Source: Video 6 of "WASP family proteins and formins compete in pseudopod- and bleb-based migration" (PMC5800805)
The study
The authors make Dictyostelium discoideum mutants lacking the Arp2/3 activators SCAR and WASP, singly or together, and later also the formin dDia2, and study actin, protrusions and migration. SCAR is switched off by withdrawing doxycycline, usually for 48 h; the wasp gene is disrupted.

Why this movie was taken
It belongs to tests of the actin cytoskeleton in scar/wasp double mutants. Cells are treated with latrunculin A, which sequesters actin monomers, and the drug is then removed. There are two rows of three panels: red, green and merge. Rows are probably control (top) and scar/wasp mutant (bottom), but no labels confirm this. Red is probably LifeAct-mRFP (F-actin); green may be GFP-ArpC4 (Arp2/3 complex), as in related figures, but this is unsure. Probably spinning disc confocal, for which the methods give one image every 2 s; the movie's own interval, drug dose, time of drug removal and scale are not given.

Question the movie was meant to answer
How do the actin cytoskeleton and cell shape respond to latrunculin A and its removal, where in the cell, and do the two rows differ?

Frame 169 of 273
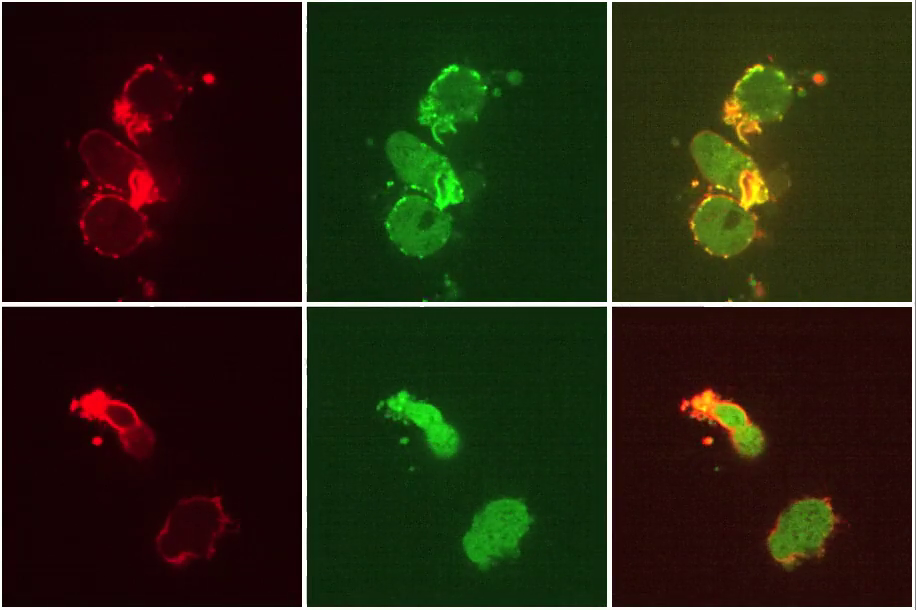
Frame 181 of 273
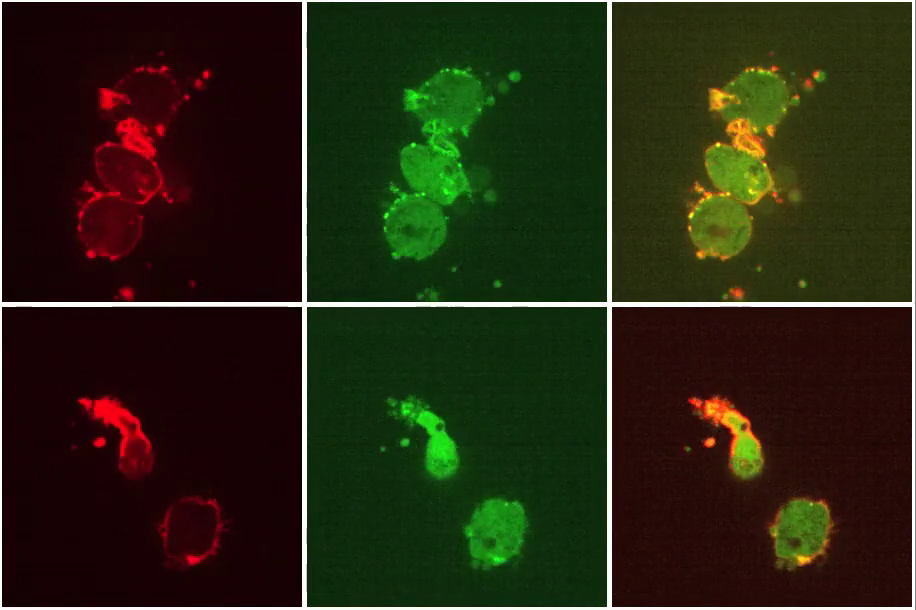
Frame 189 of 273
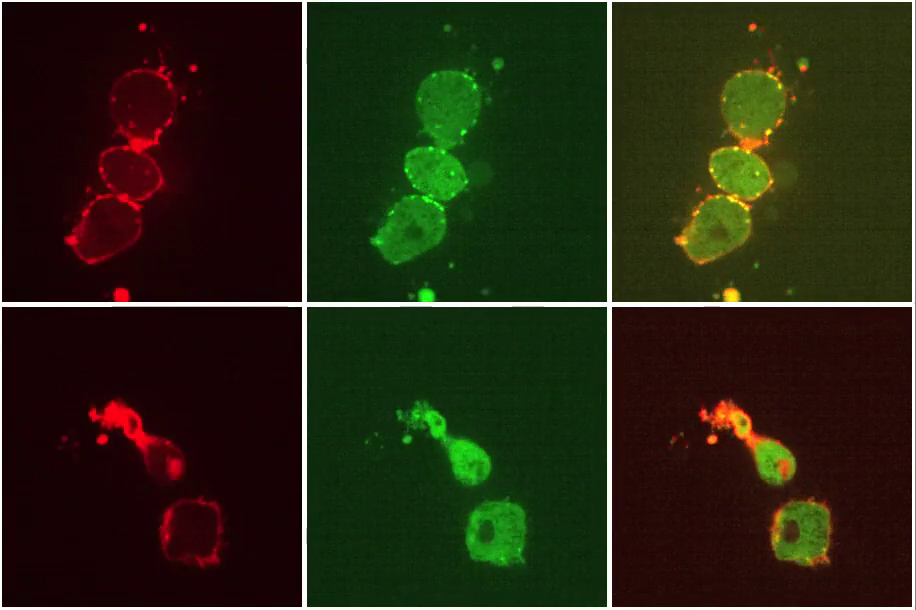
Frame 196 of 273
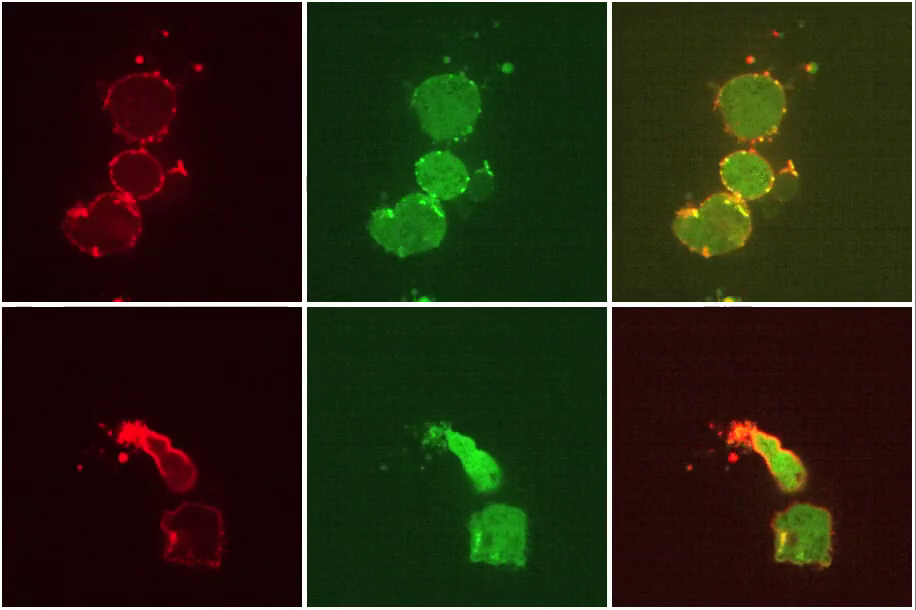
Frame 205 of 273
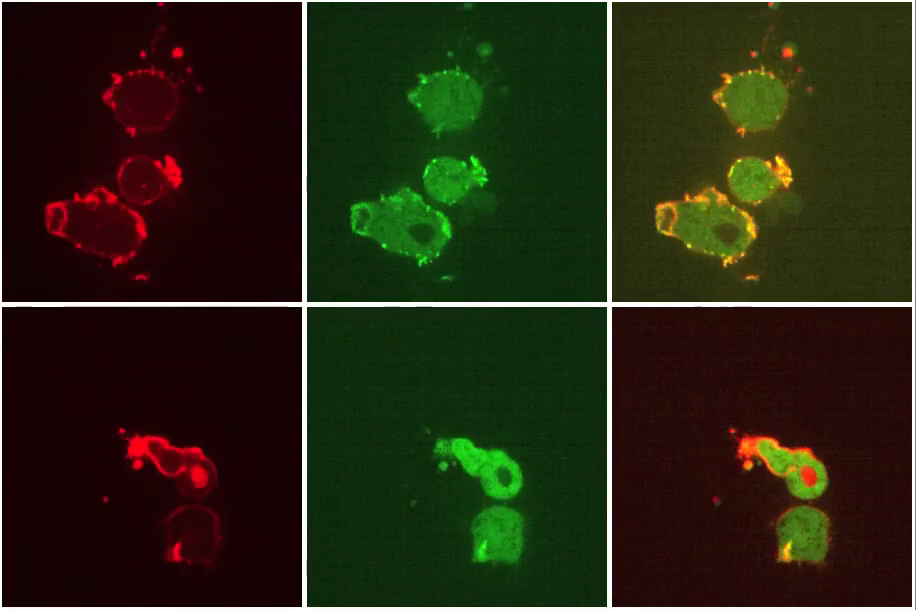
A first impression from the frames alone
Small but lasting Arp2/3 assemblies on actin in a presumed SCAR/WASP-free cell. Frames: Arp2/3 signal overlaps LifeAct in an edge pocket (160-166), a wedge (196-205), a streak through an actin clump (217-219) and a corner (to 253), at up to about twice the cytoplasmic signal. None spreads into a ruffle. Established: SCAR and WASP are the main plasma-membrane Arp2/3 activators, and WASH activates Arp2/3 on endosomes. Inference: residual SCAR, another activator, or Arp2/3 binding to existing actin could hold local networks that cannot grow. The failure to spread may be as informative as the foci.

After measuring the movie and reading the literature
Small Arp2/3 patches in SCAR-depleted, WASP-less cell
In one recovering amoeba with WASP deleted and SCAR switched off, small shifting patches of the actin-branching Arp2/3 complex still form on some of its actin, although the movie's legend says Arp2/3 localises only when SCAR is present; leftover SCAR is the likeliest but untested reason.

What could not be tested comes first: nothing here shows how much SCAR this cell holds, whether free GFP would look the same, or whether the complex at the foci is active. The finding rests on 1 of 1 scorable cell. A second cell in the same row shows no measurable enrichment, but its bright cytoplasm leaves too little display range for a fair test. No other movie images Arp2/3.

Video 6 shows WASP-null amoebae recovering from 2 uM latrunculin A, with SCAR on (top) or off (bottom). Green is the Arp2/3 subunit ArpC4, red is LifeAct, and the legend says Arp2/3 localises only when SCAR is present. That holds for large patches, not for small ones.

In the lower-right cell the first 40 frames have no region above 1.4 times cytoplasm, and 0 of 839 actin-rich rim bins in frames 1-60 reach it. From about frame 85 patches recur until about frame 256, peaking near twofold. The reported places are all visible. Each site lasts 5 to 35 frames and fades or slides, so the behaviour lasts, not the structure. The patches lie on actin, yet most actin, including spikes, lacks them.

Bleed-through was tested pixel by pixel with a harsh bound. Signal survives in 8 of 10 pocket frames, 19 of 22 base and wedge frames, 12 of 15 late wedge frames, 5 of 5 streak frames and 8 of 13 corner frames, against 0 of 60 early frames. It survives in 0 of 15 clump frames, so the clump is dropped. Equally red pixels elsewhere in the cell sit at 0.79 to 1.02 times cytoplasm.

No patch becomes a ruffle: the median largest is 46 pixels against 588 in the SCAR-on row.

The most economical cause, inferred, is leftover SCAR. The paper's blot leaves about a third of the parental amount after 48 h, and double mutants still make a few pseudopods. Against this, fluid uptake and the folate response are nearly gone. Arp2/3 held passively on dense actin is a real rival, because green and red rise almost together; WASH or another activator is also open.

The nearest paper is the source itself. Its figures show a few unremarked ArpC4 puncta in double mutants. What remains new is a small exception to one absolute sentence in a legend, most likely from incomplete depletion.

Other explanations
1. Passive binding or retention of Arp2/3 on dense actin, about 20%. For: best lag 0-2 frames at most informative sites and green rises with red. Against: pixels with the same red elsewhere in the cell are at 0.79-1.02x; 0 of 839 early actin-rich bins. Those early bins include debris and fragments, so this is not decisive.
2. Another activator (WASH or unknown), about 15%. For: the wash gene was not targeted; interior puncta in Fig. 6B could be endosomes. Against: the foci are cortical; the paper argues nothing else recruits Arp2/3 to the cortex for pseudopods. Not tested.
3. Crosstalk, folds or thickness, about 10% for the main foci; not excluded for the clump (0/15 under the harsh bound). Against for the rest; spikes stay dim. No free-GFP control.
4. A post-latrunculin overshoot: a condition compatible with 1-2 and residual SCAR; the paper has no untreated movie of this.

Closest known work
Nearest: PMC5800805 (source, opened): same cells and movie, states low residual SCAR and says Arp2/3 does not localise. What is left as new is only that small, turning-over edge foci exist in one such cell.
PMC6926487 (Amato 2019, passages opened): inducible wasA-/scrA-off cells carrying WASP CRIB mutants make spikes but no pseudopods, yet keep actin-rich puncta; the same mutant WASP puncta are Arp2/3-positive. Same: local actin assemblies without pseudopods. Differs: driven by re-expressed WASP.
PMC9511706 (passages opened): mammalian cells without WAVE complex still make weak Arp2/3-dependent lamellipodia-like networks; the Cdc42-driven ones vanish without N-WASP. Same: weaker Arp2/3 networks without the main activator. Differs: N-WASP remains.
Abstracts only: PMC5461030, PMC10152144, PMC2851664. No open paper found on edge Arp2/3 foci in SCAR/WASP-depleted Dictyostelium.

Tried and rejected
Against the reading: the late clump fails the harsh crosstalk test (0/15) and the corner passes in only 8/13 frames; the second SCAR-off cell shows no measurable enrichment; Fig. S3A, D show no useful SCAR function.
Rejected: duplicates, jumps, green saturation in the scored cell; crosstalk as sole cause for pocket, base, wedge, streak; a single lasting assembly.
No result: red-filled vacuole as crosstalk test (saturated); order of actin and Arp2/3 (0-2 frames at most sites, 6 at the sliding wedge, no correlation at the 134-154 and pocket sites).
Area counts omit frames 204-208, where the mask merged both cells; the kymograph and a check cut the cells apart by a fixed line.

